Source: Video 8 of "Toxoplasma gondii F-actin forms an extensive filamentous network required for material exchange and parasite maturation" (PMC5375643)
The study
The authors express an actin chromobody (Cb, a single-chain camelid antibody that binds filamentous actin) in Toxoplasma gondii to see F-actin in live parasites, and study what parasite actin does while the parasites grow inside host cells. Toxoplasma replicates inside a parasitophorous vacuole by endodyogeny: two daughters form within each mother cell and then bud from it.

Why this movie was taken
It follows F-actin over a long period of intracellular growth covering two rounds of replication. The parasites express Cb fused to a Halo tag (Cb-Halo); no drug treatment is stated. Single greyscale panel: bright signal reports Cb-Halo, which marks F-actin, and unbound Cb also gives a diffuse signal in the parasite cytosol. Cultures are grown on human foreskin fibroblasts; the host cell is not labelled. One image every 30 min for about 20 h; the printed clock (hours:minutes) runs from 00:00 to 20:30. Scale bar 5 µm.

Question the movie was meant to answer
How is parasite F-actin arranged within the vacuole, and does its arrangement change or stay the same as the parasites replicate?

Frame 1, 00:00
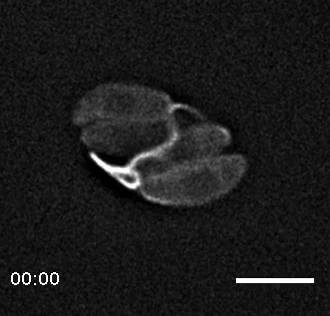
Four Toxoplasma tachyzoites share one parasitophorous vacuole inside an unlabelled fibroblast, and F-actin runs between and beyond them. If one parasite founded the vacuole, four means two rounds of endodyogeny are already done. In each round two daughters assemble inside the mother and bud from her, usually leaving their basal ends joined at a residual body. Toxoplasma actin was long thought to form mostly short, unstable filaments, so the movie asks whether a long-lived intravacuolar network exists and whether it survives or is rebuilt through division.

Now the parasites lie as two side-by-side pairs, with faint cytosolic signal that is probably mostly unbound Cb. Much stronger Cb-Halo signal marks F-actin in a strand that follows the boundary between the pairs. At one end it joins a thick, very bright bundle with a small loop, lying beside the parasites at the vacuole's edge; at the other, a thinner strand arches across a gap toward a parasite of the other pair. Because Cb is made in the parasite cytosol, these strands probably lie within membrane-bound extensions continuous with the parasites, which would link their cytoplasms. The loop could surround a residual body, but no marker here identifies one. I see no clear daughter buds, although Cb need not outline early ones.

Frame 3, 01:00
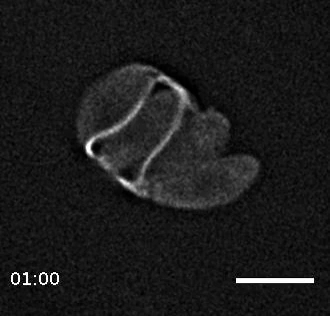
The parasites keep their F-actin connections but rearrange them within the hour, so the network behaves as a persistent yet flexible structure. The strand between the two pairs is present throughout. By 00:30 a second strand lies between the two parasites of one pair, where there was only faint signal before, and the small loop is gone. By 01:00 the two strands are joined along the vacuole's margins, nearly encircling one parasite, with dark gaps, probably vacuolar lumen, at the corners.

The thick bundle has become thinner and patchier as the new strand appeared. Its filaments may have been redistributed, for example by sliding or unbundling, or new filaments may have polymerised. Parasites in this pair also turn and change outline, so a strand could simply have been carried into the focal plane; 30-min sampling cannot separate these. The loss of the loop weakens the idea that it encircled a stable residual body.

I still count four parasites and see no clear daughter buds, so this remodelling does not require completed division.

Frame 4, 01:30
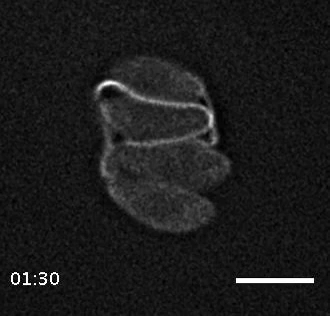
The four parasites and their F-actin network turn together, by roughly 50 degrees clockwise, so the network behaves as part of the parasite cluster. Both strands still flank the same parasite, and the most intense F-actin still caps one of its corners. The layout therefore outlasts the movement, although individual filaments could have turned over within it during the 30 min. The cause of the turn is unclear: host cytoplasm or cytoskeleton may push the vacuole, or the host cell itself may have turned.

The connections change locally. Where the strand between the two pairs met a dense F-actin patch at the vacuole margin, the patch has faded and the strand now stops short beside a dark gap. At its other end, a small triangular loop of F-actin has appeared. Filaments may have disassembled or shifted, or these thin extensions may have tilted out of focus. I still count four parasites and see no clear daughter buds.

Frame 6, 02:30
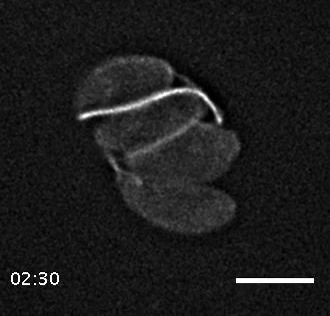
The F-actin network keeps its overall layout while the strand that formed within one pair straightens and becomes its main cable, suggesting a flexible bundle that bends and swings with the parasites. The cluster now tilts counterclockwise, partly undoing the earlier turn, so the movement looks more like rocking than steady rotation. The hook at one end of this cable opens by 02:00 and is gone by 02:30. Its visible length stays near 10 µm, longer than a typical tachyzoite, so unbending explains the change without much net growth.

This cable becomes brighter and more even, while the strand between the two pairs, at first the main connection, is now less than half as bright and by 02:30 no longer clearly joins it. Filaments may have been bundled into the cable, perhaps by sliding or new assembly, but a shift in focus could produce the same contrast. A thin link still connects the outermost parasite to the cable. At the opposite margin, a small F-actin loop at 02:00 becomes a fork by 02:30, so side connections change faster than the cable. Four parasites remain, without clear daughter buds.

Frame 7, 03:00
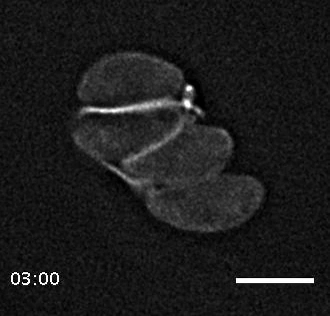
The exposed end of the main F-actin cable folds up or retracts while the part held between parasites stays put, so the cable's free end seems less stable than its flanked stretch. At 02:30 that end arched several micrometres around the neighbouring parasite. Now it is replaced by two very bright foci about 1 µm apart and a short stub, while roughly 6.5 µm of cable remains between the cells. The filaments may have buckled, coiled or been pulled together, perhaps by a myosin, or the end may have tilted along the viewing axis, stacking its signal. Disassembly alone would not readily produce such bright foci.

The fainter strand between the two pairs brightens slightly and curves up toward these foci, nearly restoring the junction that had faded, so that loss was reversible or a focus effect. At the opposite margin, the end parasite shifts outward by almost 2 µm, and the forked connection becomes a longer, straight strand, as if drawn taut while still holding the cells together. Four parasites remain, without clear daughter buds.

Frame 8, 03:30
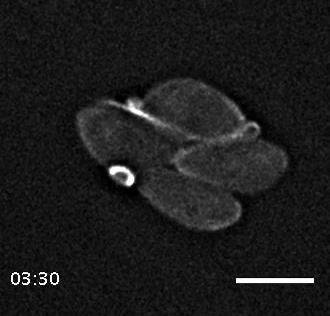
The parasites slide past one another and the F-actin network reorganises with them: its links persist, but its densest F-actin changes place and shape. If I match the cells correctly, one parasite has moved about 4 µm along its neighbour. The main cable still runs between these two, again for about 6.5 µm, and now meets a fainter strand between the shifted parasite and a third one. So the cable probably stays with the cell boundary as the cells regroup.

At the margin, the strand that looked taut at 03:00 is replaced by a very bright ring, about 1.5 µm across. The strand may have recoiled into a coil once tension was released, but its modest earlier signal suggests extra filaments were gathered or polymerised there, or brought in from another plane. Across the vacuole, the two intense foci are gone and a dimmer loop caps the far strand. The vacuole could also have rolled, relocating dense F-actin. Four parasites remain, without clear daughter buds.

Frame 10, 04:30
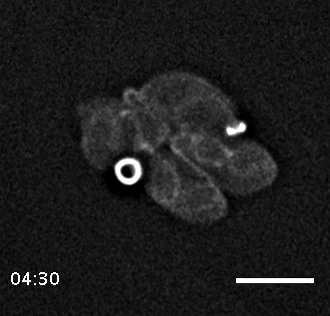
The parasites appear to begin another round of endodyogeny while the long F-actin strands between them give way to compact structures at the vacuole's edge. At 04:00 one parasite contains a faint oval contour. By 04:30 similar contours, roughly 2 µm wide and 3 µm long, lie inside at least two other parasites, and the first looks subdivided. These are probably growing daughters, whose boundaries exclude or gather Cb; nuclei or overlapping cells could look similar, but their near-simultaneous appearance fits the coordinated division known within vacuoles.

The main cable shortens by 04:00 to a bright rod with faint remnants between cells, and by 04:30 only a dim loop remains at its outer end. Meanwhile the crescent-like ring closes into an even circle about 1.7 µm across, and the opposite loop brightens, then condenses into a compact, two-lobed bundle. Filaments may have been drawn into these bundles, or disassembled and regrown there; strands leaving the focal plane could also contribute. Thus the network is extensively remodelled, but not eliminated, as division apparently starts.

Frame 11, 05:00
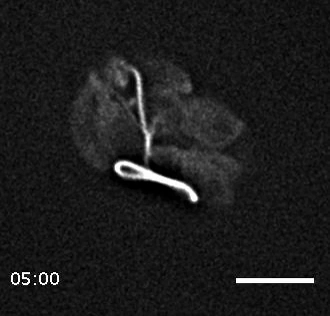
The long F-actin connections are back within 30 min, so the strands that seemed to give way to compact structures at 04:30 were probably stored, moved or out of focus rather than dismantled for division. The bright ring at the vacuole's edge is now a lasso: a loop about 2 µm long with a thick tail of 3-4 µm. Its contour, roughly 8 µm, is nearly twice one turn of the earlier ring, so a cable coiled more than once could have partly unwound; new polymerisation is also possible. A thinner strand, about 6 µm long, now runs between parasites, forks toward a neighbour and fades as it nears the lasso.

The two-lobed bundle at the opposite margin is gone. Parasite outlines have also changed and dimmed, so the cluster has probably rolled or shifted in focus, bringing different strands into view. An oval contour persists in one parasite, but the others are less clear, leaving daughter budding likely but unconfirmed.

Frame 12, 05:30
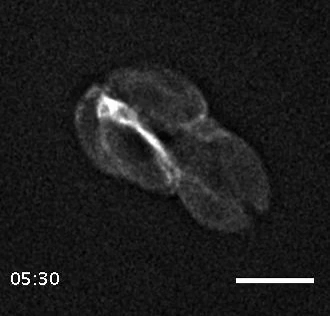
The parasites regroup into a longer cluster, about 14 µm end to end, and F-actin again forms one cable between them, so the connection outlasts another large rearrangement. The lasso at the vacuole's edge is gone. A cable and dense node together span about 7 µm, and the cable's far end splays into two fine strands where parasites meet, suggesting that it is a bundle of thinner strands that can separate. The node is an open mesh of small loops between two parasites. The lasso may have opened and spread into it, or the thinner strand of 05:00 may have swung round and thickened while the lasso disassembled or left the focal plane; the frames do not show which.

Parasite edges are crisper, so focus or orientation has changed too. At least two parasites now contain a second outline, and at the opposite end two tapered tips are separated by a notch. I count four main bodies with these further outlines, which fits daughters beginning to emerge from their mothers, although overlapping neighbours could look similar.

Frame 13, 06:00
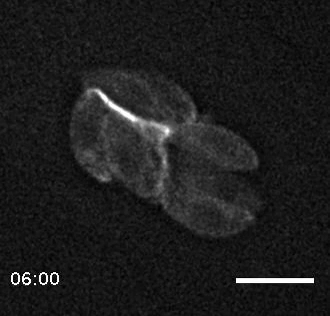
The F-actin network stretches out again: the open mesh at one end of the cable is gone, and a taut, bright bundle about 4 µm long lies near its former site, between two parasites. The bundle continues through a dimmer stretch to a bright corner, where a small web of faint strands fans out. From there a thinner strand runs about 4 µm along the boundary between the two groups of parasites. The whole path is now about 10 µm, against 7 µm at 05:30, so the mesh's loops may have been drawn out into cable as the cells shifted, although polymerisation or a strand entering focus could also add length.

Division now looks likely. The parasite with an inner contour at 05:30 has a notch at its outer edge and appears as two bodies side by side, a faint line divides another lengthwise, and a deeper cleft separates slender parasites at the opposite end. I count at least six bodies where four stood at 04:00. Daughters have probably emerged within the two hours since the first inner contours; overlapping parasites sliding apart could look the same, but would not explain so many new boundaries at once. F-actin strands still run between parasites as this happens.

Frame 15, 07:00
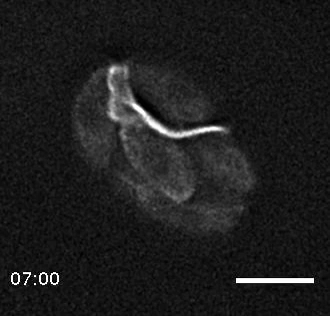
The F-actin cable loosens and then tightens again within the hour while the parasites around it shift, so the connection is kept but its packing changes quickly. By 06:30 the densest F-actin caps one parasite at the vacuole's edge, while the rest of the cable is patchy and the side strand between the two groups has faded. By 07:00 a smooth, bright cable about 7 µm long runs between parasites. At one end it opens into a narrow, closed outline, roughly 3.5 µm long and 1 µm wide. The cable may have split into strands there, or F-actin may line a membrane-bound extension or residual body. Bundling of loose filaments or new polymerisation could explain the evenness, as could the cable settling into focus, since several parasites are now blurred.

At 06:30 the slender parasite at the edge is separated by a dark gap, and a line still divides another parasite lengthwise, supporting at least six bodies. Eight are not all visible in this plane, so I cannot say every mother has finished dividing.

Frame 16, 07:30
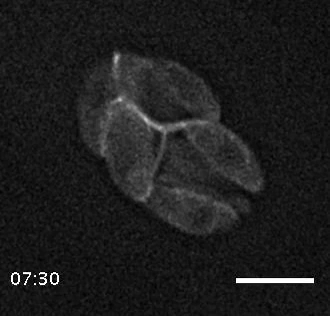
The F-actin cable keeps its course between the parasites while its dense bundle thins and a side branch appears, so the network keeps its backbone as it redistributes filaments. The cable still follows the same shallow V, about 7 µm long, but is much dimmer. A strand of about 4.5 µm now leaves its bend and runs between two parasites. The bundle may have shed filaments into this branch or partly disassembled. Photobleaching is unlikely, because the parasite cytosol is no dimmer, but sharper parasite outlines show that focus has changed, so the branch could have entered the plane.

The narrow closed outline is gone, leaving a short strand at the vacuole's edge, which argues against a stable residual body there.

With sharper edges I distinguish six or seven bodies, several of them slender, so budding is probably complete in most mothers, with any remaining progeny out of this plane. The cable's outer end meets the blunt end of one parasite whose tapered end points outward, consistent with a basal connection.

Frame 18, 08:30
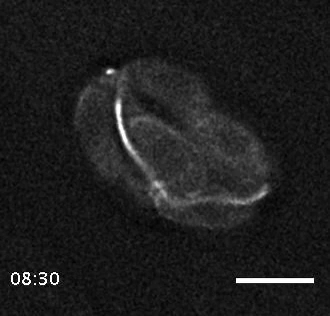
The parasites regroup and their F-actin joins into one long cable, so the branched network can be rebuilt as a single bundle within 30 min. By 08:00 the V and its side branch are replaced by a smooth, bright strand, about 14 µm long, that curves between the outer parasites and the central ones. The earlier V, branch and edge strand together measured about 13 µm, so existing strands could have been realigned end to end. New polymerisation or a tilt of the network into the focal plane could also supply the length and brightness.

By 08:30 the cable keeps its course, but its F-actin becomes uneven: one half is brighter and compact, the other dims, and a small mesh forms where they meet, beside the loop seen at 08:00. A hooked strand at the vacuole's edge gives way to a very bright focus. Filaments may be sliding or bundling toward these sites, although the parasites also blur.

I distinguish about seven bodies at 08:00, fewer clearly at 08:30. They have smooth edges and no inner outlines, as expected of daughters that have left their mothers, so the round that began near 04:00 is probably over.

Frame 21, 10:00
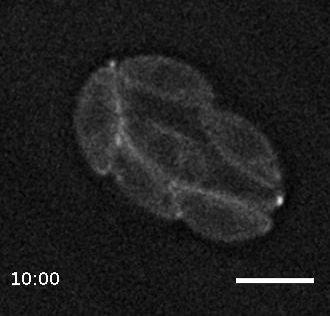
The parasites thin out their long F-actin cable in stages while keeping nearly the same arrangement, so this change is less easily blamed on cells regrouping than earlier ones. By 09:00 the end half has faded to a broad, dim band, and a very bright focus has formed where the cable's tip reached the vacuole's edge. The other half shortens to about 4 µm, persists through 09:30, and is gone as a bright bundle by 10:00. The mesh at the bend also fades, leaving faint lines that could be thin strands or just adjoining parasite margins.

The cable probably disassembled or spread into thinner strands, with some filaments drawn into the end focus. Bleaching is unlikely, since the cytosol has not dimmed comparably, but the cable may have left the focal plane as parasite outlines sharpened.

Six bodies are in sharp focus at 10:00, the outer ones about 3 µm wide, and two dimmer strips between them could be further parasites above or below the plane. Eight parasites, the product of one complete round from four, are therefore likely. The opposite edge focus persists but dims, so the vacuole still holds compact F-actin.

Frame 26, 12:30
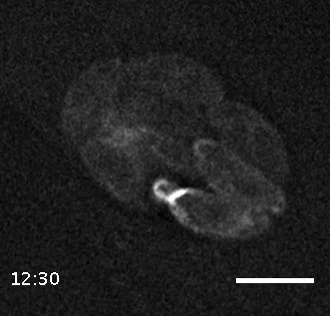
The parasites keep F-actin along one path between them for about two hours, then the network abruptly reorganises. The faint lines at 10:00 were probably thin strands, so the cable's loss was overstated: by 10:30 and 11:00 F-actin follows the same boundaries for about 15 µm, with bright foci at junctions. Its filaments then shift along this path, gathering in a focus at the vacuole's edge by 11:30 and in a bent bundle and small mesh at the junctions by 12:00. One parasite's rim also brightens, from cortical F-actin or an overlapping strand.

By 12:30 the path is mostly gone. A very bright rod and a loop about 1 µm wide sit at that parasite's inner end, where a dark gap now separates it from its neighbours. The cable may have detached there and recoiled, or its filaments may have been gathered by motors. Blurred outlines mean that the other strands may have left focus.

Until 11:00 the parasites have plain interiors and swell, so the vacuole lengthens from about 15 to 16 µm. By 12:00 a curved line crosses the parasite with the bright rim, and a dark rounded area about 2 µm wide lies in a central one. These could be early daughters of another round, or nuclei coming into view.

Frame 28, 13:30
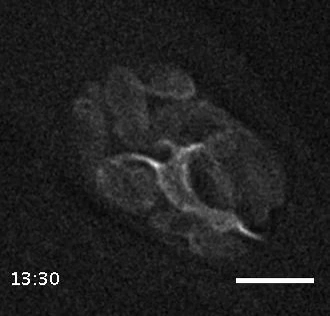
The parasites appear to bud a second time, and their F-actin stays connected while they do. At 13:00 about five round to oval outlines, mostly 2-3 µm across, lie inside the parasites, as at 04:30; they are probably growing daughters, although nuclei could look similar. By 13:30 most are gone and the large, smooth parasites have been replaced by about ten smaller bodies, several of them slender fingers roughly 2 µm wide. Eight mothers would give sixteen, so some must lie outside this plane or still be emerging. This comes about 9 h after the first inner contours, near the 8 h cycle implied for tachyzoites by other work [PMC12345243].

At 13:00 the bright rod and loop have dimmed into a strand along the parasite they capped, while a thin strand links that site to a wedge-shaped F-actin patch across the vacuole. The detachment I suggested at 12:30 was therefore brief, or the link was out of focus. By 13:30 a path about 12 µm long crosses the vacuole's centre and splits to outline a slender body, roughly 6 µm by 1.6 µm. This may be a wide extension, or the emptied remnant of a mother, since in a related recording of this study the Cb-rich rear of each mother was left behind as its daughters emerged.

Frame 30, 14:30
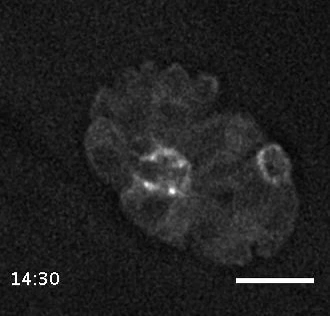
The parasites draw their F-actin from a path across the vacuole into a central hub, with a larger number of smaller cells now arranged around it. By 14:00 the slender outlined body is gone; in its place, a ring nearly 2 µm wide bears a straight arm of about 4 µm and a shorter one, both running between parasites. By 14:30 the arms are lost, and a larger, open-sided loop, about 3 µm across, carries several bright foci.

The hub is probably a residual body or pooled extensions at the cells' basal ends: after repeated divisions tachyzoites are known to stay attached by their basal poles and form rosettes around such a body [PMC6785269], but no marker identifies it here. Arm filaments may have been gathered into the hub, disassembled or left focus as the parasites shifted. A separate F-actin ring, 2 by 2.6 µm, appears at the vacuole's edge, perhaps a second residual body, a parasite's cortex seen end-on or a looped cable.

By 14:30 the vacuole's margin is scalloped. Five narrow lobes about 1.6 µm apart fill a stretch where two or three parasites, about 3 µm wide, lay at 10:00, and at least eleven bodies are visible in this plane. A second round of division is therefore probably complete, from about eight parasites toward sixteen.

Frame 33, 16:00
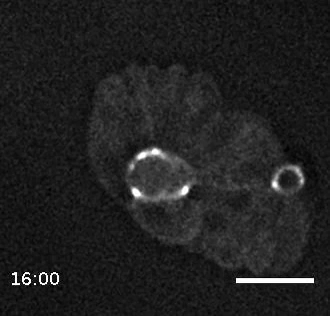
The parasites now keep their F-actin around a central compartment for 90 minutes, a steadier arrangement than the cables before it. The open-sided loop of 14:30 fills in along its missing side and is a closed outline by 15:30, about 4.3 by 3.4 µm at 16:00. Its bright foci change position and number along the rim, so filaments probably still slide, bundle or turn over within a lasting shape. In other Toxoplasma vacuoles, actin bundles circulate and transiently associate inside the residual body within minutes [PMC6744512].

The hub's interior is nearly twice as bright as the parasite cytosol, which fits a membrane-bound residual body holding both free Cb and fine F-actin, although haze from the rim may add to it. Elongated parasites fan out from one side of it, strengthening the rosette reading; a parasite with cortical F-actin seen in cross-section could look similar.

The edge ring shrinks to about 2 µm, rounds up and brightens around a darker interior, as if its filaments were compacted by contraction or bundling; a coil or small vesicle is possible. Only a faint line lies between ring and hub, so any remaining link is thin or out of focus. About a dozen narrow lobes remain along the margin, so the enlarged progeny number holds.

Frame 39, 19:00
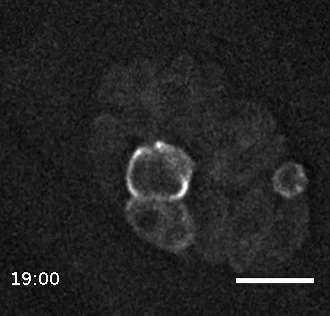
The parasites keep F-actin concentrated at the rims of rounded compartments, and no long cable reforms over these three hours. The central compartment stays about 4 µm across while its brightest patches move around the rim, so its shape outlasts the arrangement of its filaments. By 18:30 the rim dims and bulges on one side; by 19:00 it is partly bright again, with a small knob. This could be membrane blebbing or local filament rearrangement, though focus also shifted.

From 17:30 the adjoining body gains an F-actin rim too. By 19:00 it is brighter than the surrounding parasites and contains a dark round area, perhaps a vacuole or nucleus. Both bodies could be rounded parasites with cortical F-actin, or two residual bodies: in a related recording of this study each dividing mother left its own Cb-rich compartment, one with a dark centre. The edge ring breaks into foci, appears as an arc at 18:30, then returns dimmer, arguing against steady contraction.

Oval contours at 18:00–18:30 may be daughters of a further round or sharper parasite margins. The parasites' cytosol has dimmed slowly through the interval, so bleaching or focus may hide thin connections.

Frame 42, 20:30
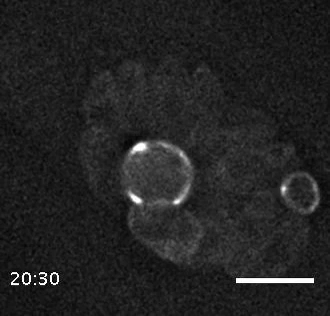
The central compartment holds its shape while F-actin around its rim gathers into a few dense patches, so filaments still move or turn over within a lasting outline. The knob is gone by 19:30, as broad arcs give way to separate patches. By 20:00 two of these sit at either edge of the contact with the adjoining body, perhaps bundled or anchored where the membranes part. By 20:30 one has thinned into an arc.

The compartment is now round except at that contact, about 4.5 µm across, with an even interior more than twice as bright as the parasites. This favours an actin-rich residual body, though a swollen parasite remains possible. The neighbour's dark area shifts to its other side by 19:30 and then loses contrast, so it was probably not a fixed organelle. The edge ring has widened to about 2.6 µm and smoothed, suggesting a vesicle or extension rather than a tightening coil.

Scalloped margins show that the many narrow parasites are still present, but dim signal prevents a new count. F-actin thus persists to the end, changing from intercellular cables to rims; thin connections could still be hidden.

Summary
Toxoplasma tachyzoites in one vacuole share an F-actin network that is repeatedly remodelled as they move and, probably, divide twice. The Cb-positive strands probably lie in membrane-bound extensions joining the cells. At 00:00 four parasites are linked by a strand and a dense edge bundle. Until 03:30 the strands flex and swing with the cells, while one margin strand becomes a compact ring.

Inner contours at 04:00–04:30 suggest daughters forming by endodyogeny. Long strands fade, then return by 05:00. At least six bodies are visible by 06:00, and about eight are likely by 10:00. Through this time cables alternate between long bundles, branches, meshes and compact loops. Sliding, bundling, turnover and focus shifts could each contribute.

Inner outlines appear again at 12:00–13:00. By 13:30 about ten small bodies are visible, and by 14:30 narrow lobes scallop the margin, as expected if eight parasites were becoming sixteen. F-actin meanwhile collects in a hub, which becomes a closed rim by 15:30. At 20:30 the rim surrounds a round compartment, probably a residual body, and a smaller edge ring remains, with no long cable visible.

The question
The movie answers this largely. Parasite F-actin forms strands and bundles between the cells and at the vacuole's edge (00:00, 03:30, 07:00), and later rims around rounded compartments (20:30). Some F-actin structure is visible in every frame, through both probable divisions (04:00 to 06:00 and 12:00 to 14:30), so the arrangement changes greatly without F-actin disappearing. Strands lost at 04:30 and 12:30 are seen again by 05:00 and 13:00, which fits persistence with remodelling.

The movie does not show whether the same filaments last, or whether every parasite stays connected. One focal plane without a membrane marker also leaves exact parasite numbers uncertain.

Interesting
1. Cables alternate with compact rings, as in the ring at 03:30 and lasso at 05:00. Motors may gather and release filaments, or strands may recoil when tension falls. I am moderately sure of the shape changes and unsure of the cause. Fast 3D imaging, laser cutting, and depletion of myosins or formins would test this; formin FRM3 is a good first target, since without it parasites lose rosettes and most exchange between cells [PMC6372287].

2. After the second division F-actin moves from cables to rims, whereas after the first it formed cables again. With more parasites, the network's membranes may merge into a residual body, or parasites may be rounding up under stress or long imaging. The change is clear; its meaning is uncertain. Plasma-membrane, inner-membrane-complex and nuclear markers, with less-illuminated controls, would distinguish these.

3. From 15:30, apart from a dip near 19:00, the central compartment's interior is about twice as bright as the parasites' cytosol, although open continuity should even out free Cb. It may be rich in fine F-actin, sealed off, or simply better focused. My confidence is low. FRAP of a soluble protein between compartment and parasites, with z-stacks, would test exchange.

